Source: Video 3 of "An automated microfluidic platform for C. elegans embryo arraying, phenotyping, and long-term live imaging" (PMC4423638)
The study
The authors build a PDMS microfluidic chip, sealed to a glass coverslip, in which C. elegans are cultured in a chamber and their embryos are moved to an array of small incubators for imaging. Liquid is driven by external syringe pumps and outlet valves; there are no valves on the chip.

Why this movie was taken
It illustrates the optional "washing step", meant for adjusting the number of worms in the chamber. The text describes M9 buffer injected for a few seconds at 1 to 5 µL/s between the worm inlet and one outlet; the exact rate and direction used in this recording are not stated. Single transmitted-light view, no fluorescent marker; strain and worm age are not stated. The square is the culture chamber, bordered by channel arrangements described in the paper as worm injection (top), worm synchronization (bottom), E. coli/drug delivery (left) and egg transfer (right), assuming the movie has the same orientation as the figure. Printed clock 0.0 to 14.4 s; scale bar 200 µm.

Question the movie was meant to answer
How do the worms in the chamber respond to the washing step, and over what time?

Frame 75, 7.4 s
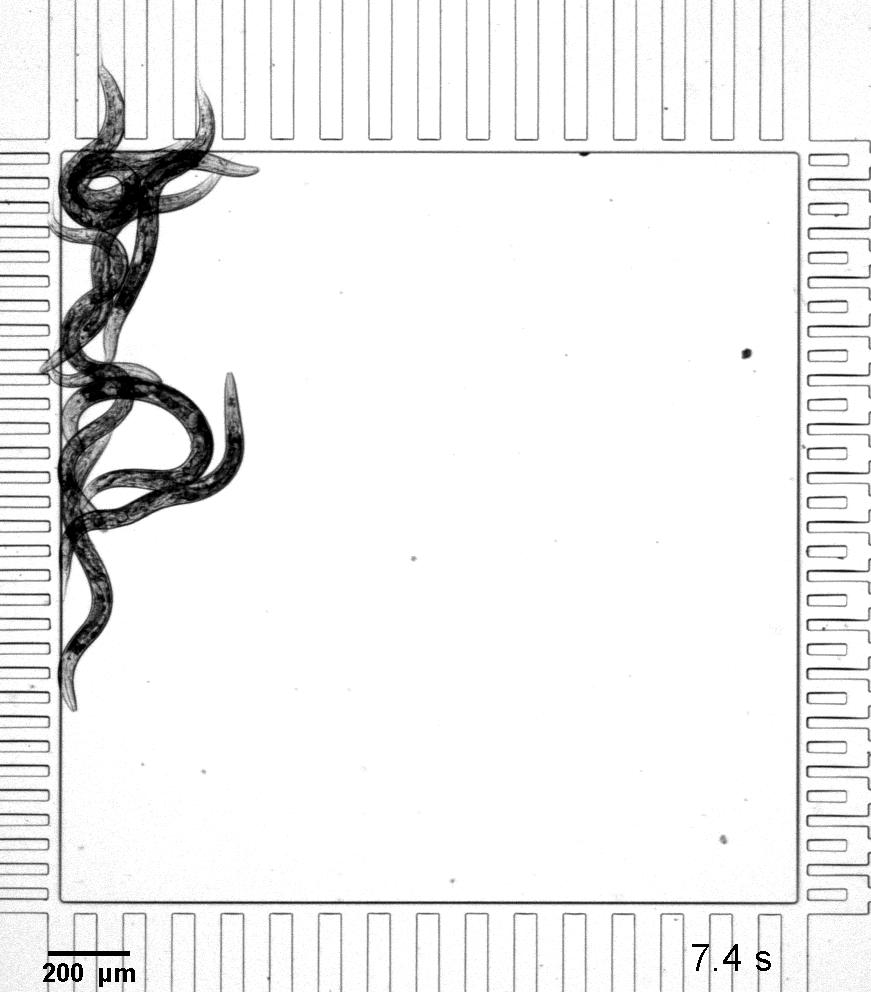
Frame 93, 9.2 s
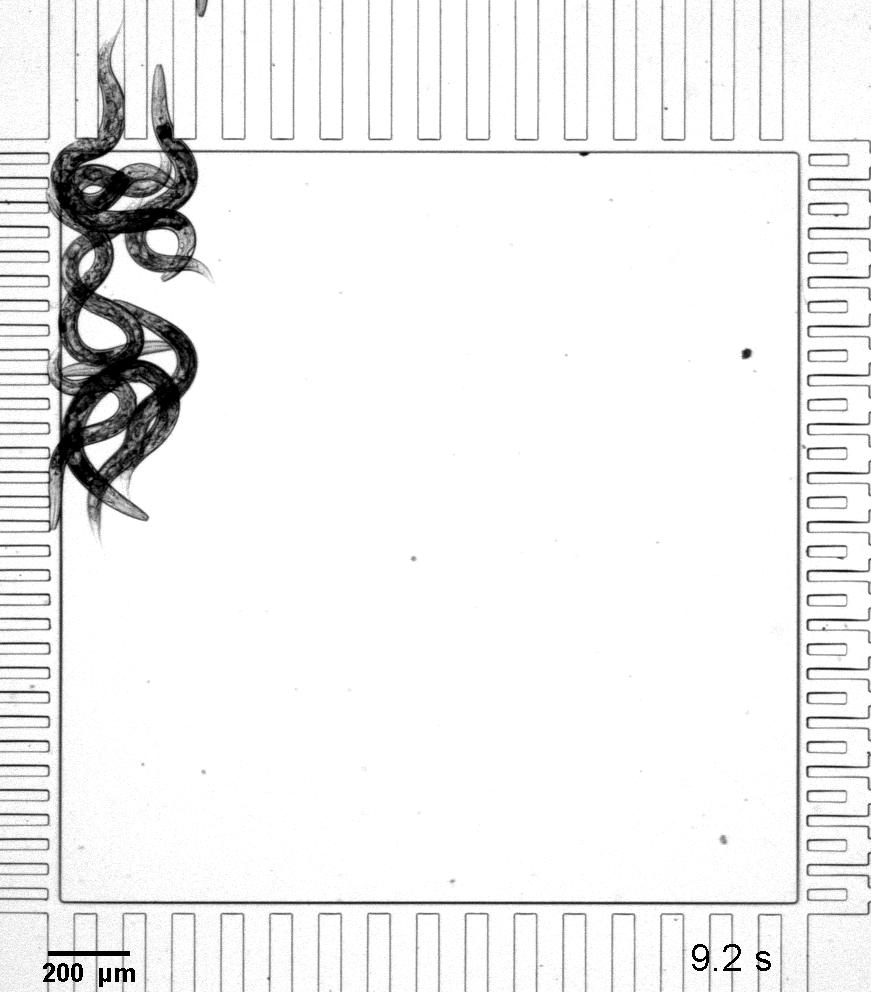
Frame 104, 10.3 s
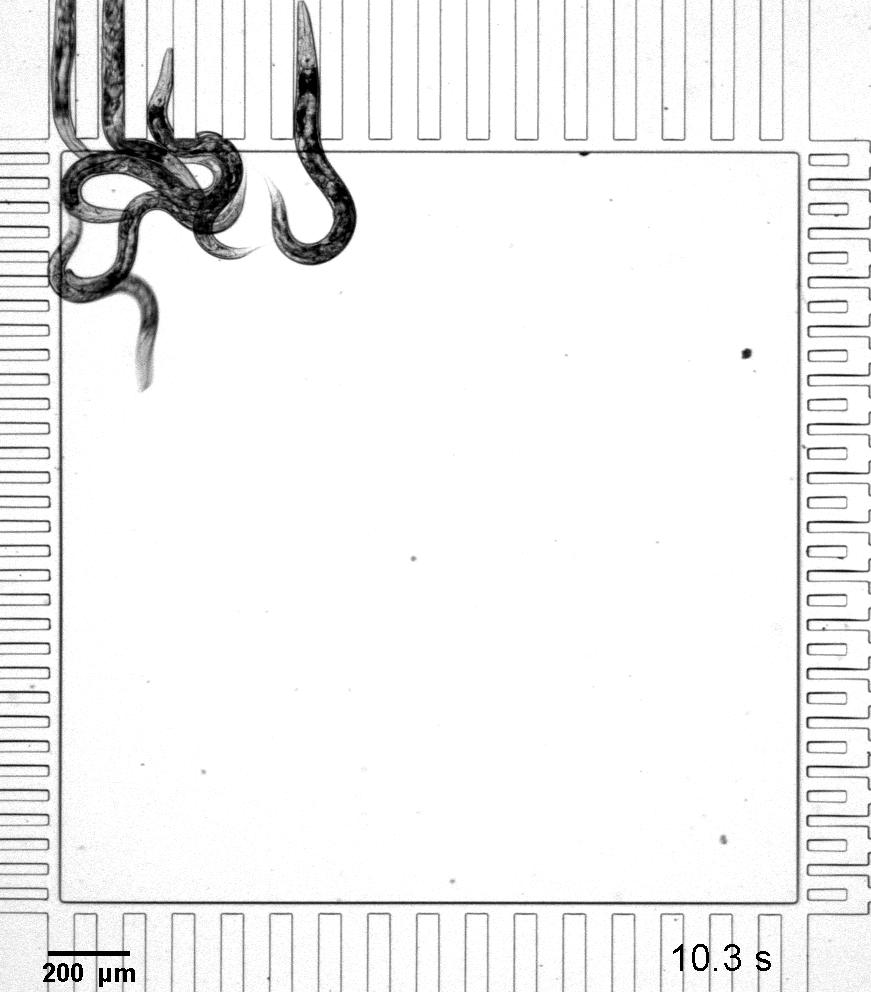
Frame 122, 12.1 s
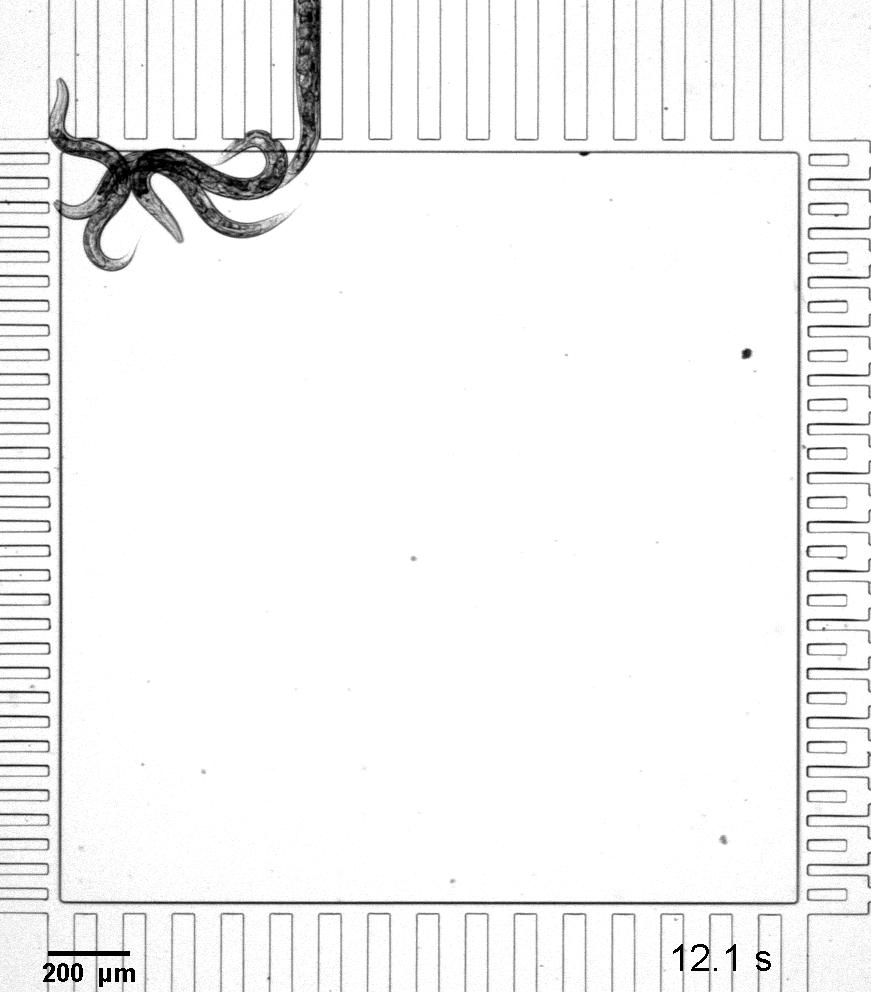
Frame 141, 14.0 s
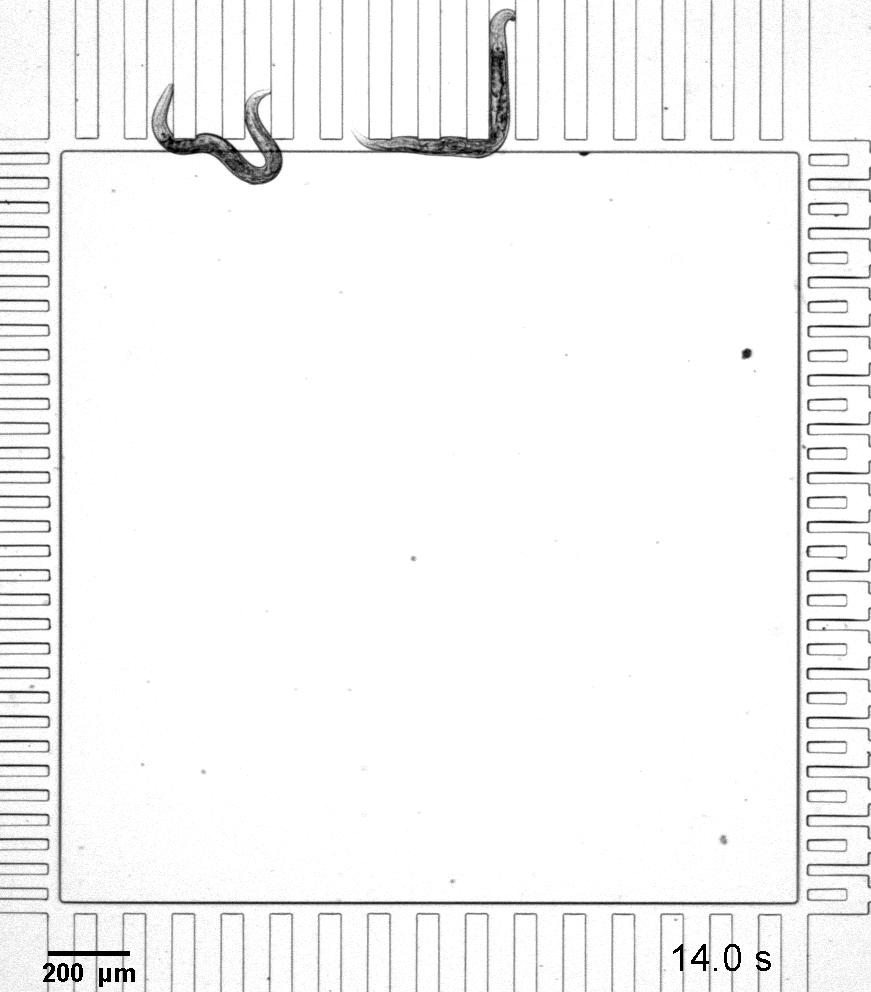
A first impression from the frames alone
Most worms leave tail-first, with heads facing upstream. By the frame-by-frame tally, about six of nine worms leave tail-first, two head-first and one folded. Three explanations compete. The fine tail may simply enter a gap more easily than the blunt head. Drag may turn a swimmer so that its head points into the flow. Or the worms may actively swim upstream and lose. From other work, small nematodes can orient against flow near surfaces, and a washout would expose that as tail-first loss. Nine crowded worms cannot establish a bias, and gap-entry geometry is the simplest explanation.

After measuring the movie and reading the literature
Washed-out worms leave either end first
When nine small worms were flushed out of a chamber through narrow gaps, six left tail-first and three head-first, too few to tell from chance, and in a companion movie worms also left both ways round.

The decisive tests, paralysed worms and many single worms at known flow, cannot be run on these movies. What can be tested is whether nine exits show a bias, and they do not.

Nine adult-sized C. elegans start in the chamber and all leave through gaps along the top wall. I scored each exit by the end last in the gap, the pale blunt pharynx being head and the long whip tail. Six of nine leave tail-first and three head-first. The first reader's count is nearly right, but 6:3 gives p=0.51 and a tail-first interval of 30-93%. That interval also leaves room for a real bias.

Evidence points both ways. Worms E and H go in as folded loops, F spans two gaps with an end in each, and I has its tail in a gap, withdraws it and leaves head-first. In these four, folding, contest or reversal set the direction. The other five run four tail to one head, which favours the reader, although C's entry was not seen and D rests on two frames. Two of three early head insertions were fully withdrawn, which also fits easier loss of tails. Before exit, the animals are coiled or tangled against the left wall and, by eye, heads point many ways.

The side channels are swapped left to right relative to Fig. SI1. A half-turn would make the exit wall the synchronization filter, fitting the stated In1 to Out1 wash; a mirrored view would leave it the injection filter. I favour the half-turn, but it is inferred.

Video 2, worm injection at a stated 500 nL/s, is the best comparison available. Worms leave at its top wall both ways: about five head-first and four to five tail-first. This tally is approximate, includes larvae and omits ambiguous ends, so it weakens the claim without refuting it. Two adults arrive head-first. Video 11 offers no test.

The preferred explanation is mechanical chance: whichever part is caught and not pulled back goes first. An advantage for the tapering tail is the main rival. Neither cause is tested, and upstream swimming has no positive evidence here.

The source passages and figures I opened do not report exit direction. Worms entering channels either way is known: one curved device favoured the head 70 to 30% in 69 worms, and another chip records both orientations, with tail-first worms facing the flow. Only a nine-worm tally is new, too small to interpret.

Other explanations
(1) The fine tail enters or stays in gaps more easily than the head. About 25%. For: 4:1 in undisturbed exits; tails A and B stay in gaps for about 0.7 s and several seconds before leaving; two of three early head insertions are fully withdrawn. Against: worm I withdraws its tail and leaves head-first; Video 2 is mixed; a different device favours head entry (PMC3335040). Not tested.
(2) Passive drag turns swimmers to face the flow. About 5%. Against: before the gaps the worms are coiled or tangled along the left wall with heads pointing many ways; judged by eye, head angles were not measured. Flow was not measured.
(3) Active upstream swimming. About 3%. Against: I saw no sustained head-upstream swimming, and two adults in Video 2 near f89-95 enter with heads downstream. No paralysed control.
(4) Scoring error reverses the majority. About 2%. C and D rest on one to four frames; if both were wrong the split would be 4:5.

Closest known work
Nearest, PMC3335040 (opened at passages): C. elegans entering a curved microchannel did so head-first in 70±6% and tail-first in 30±6% (n=69, p<0.01). Same: entry direction of worms loaded into a channel is scored. Differs: curved imaging device, opposite majority, no washout.
PMC6287544 (opened at passages): worms propelled by syringe into traps lodged 'either head-first or tail-first', tail-first worms having heads directed into the perfusate flow. Same: both directions, and the head-upstream consequence. Differs: no washout.
PMC9958070 (opened at passages): direction is set deliberately by loading.
PMC8160355, PMC4804285, PMC6668461 (search openings only): rheotaxis in other organisms.
Left as new: only this device's nine-worm tally, which establishes no bias. From memory there is a paper on undulatory worms facing flow near surfaces; rheotaxis searches did not return it, so it is a lead, not a test.

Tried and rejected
A preserved head-upstream posture before exit: not seen by eye in frames 30-74; angles not measured. Video 11 as a replicate: rejected, it shows the egg-transfer filter and the sampled frames contain no adult washout. Treating the top wall as certainly the injection filter: not justified, though a mirrored view would keep it so. Flow direction and speed from drifting particles: not obtained; an empty region gives only a near-zero frame difference.

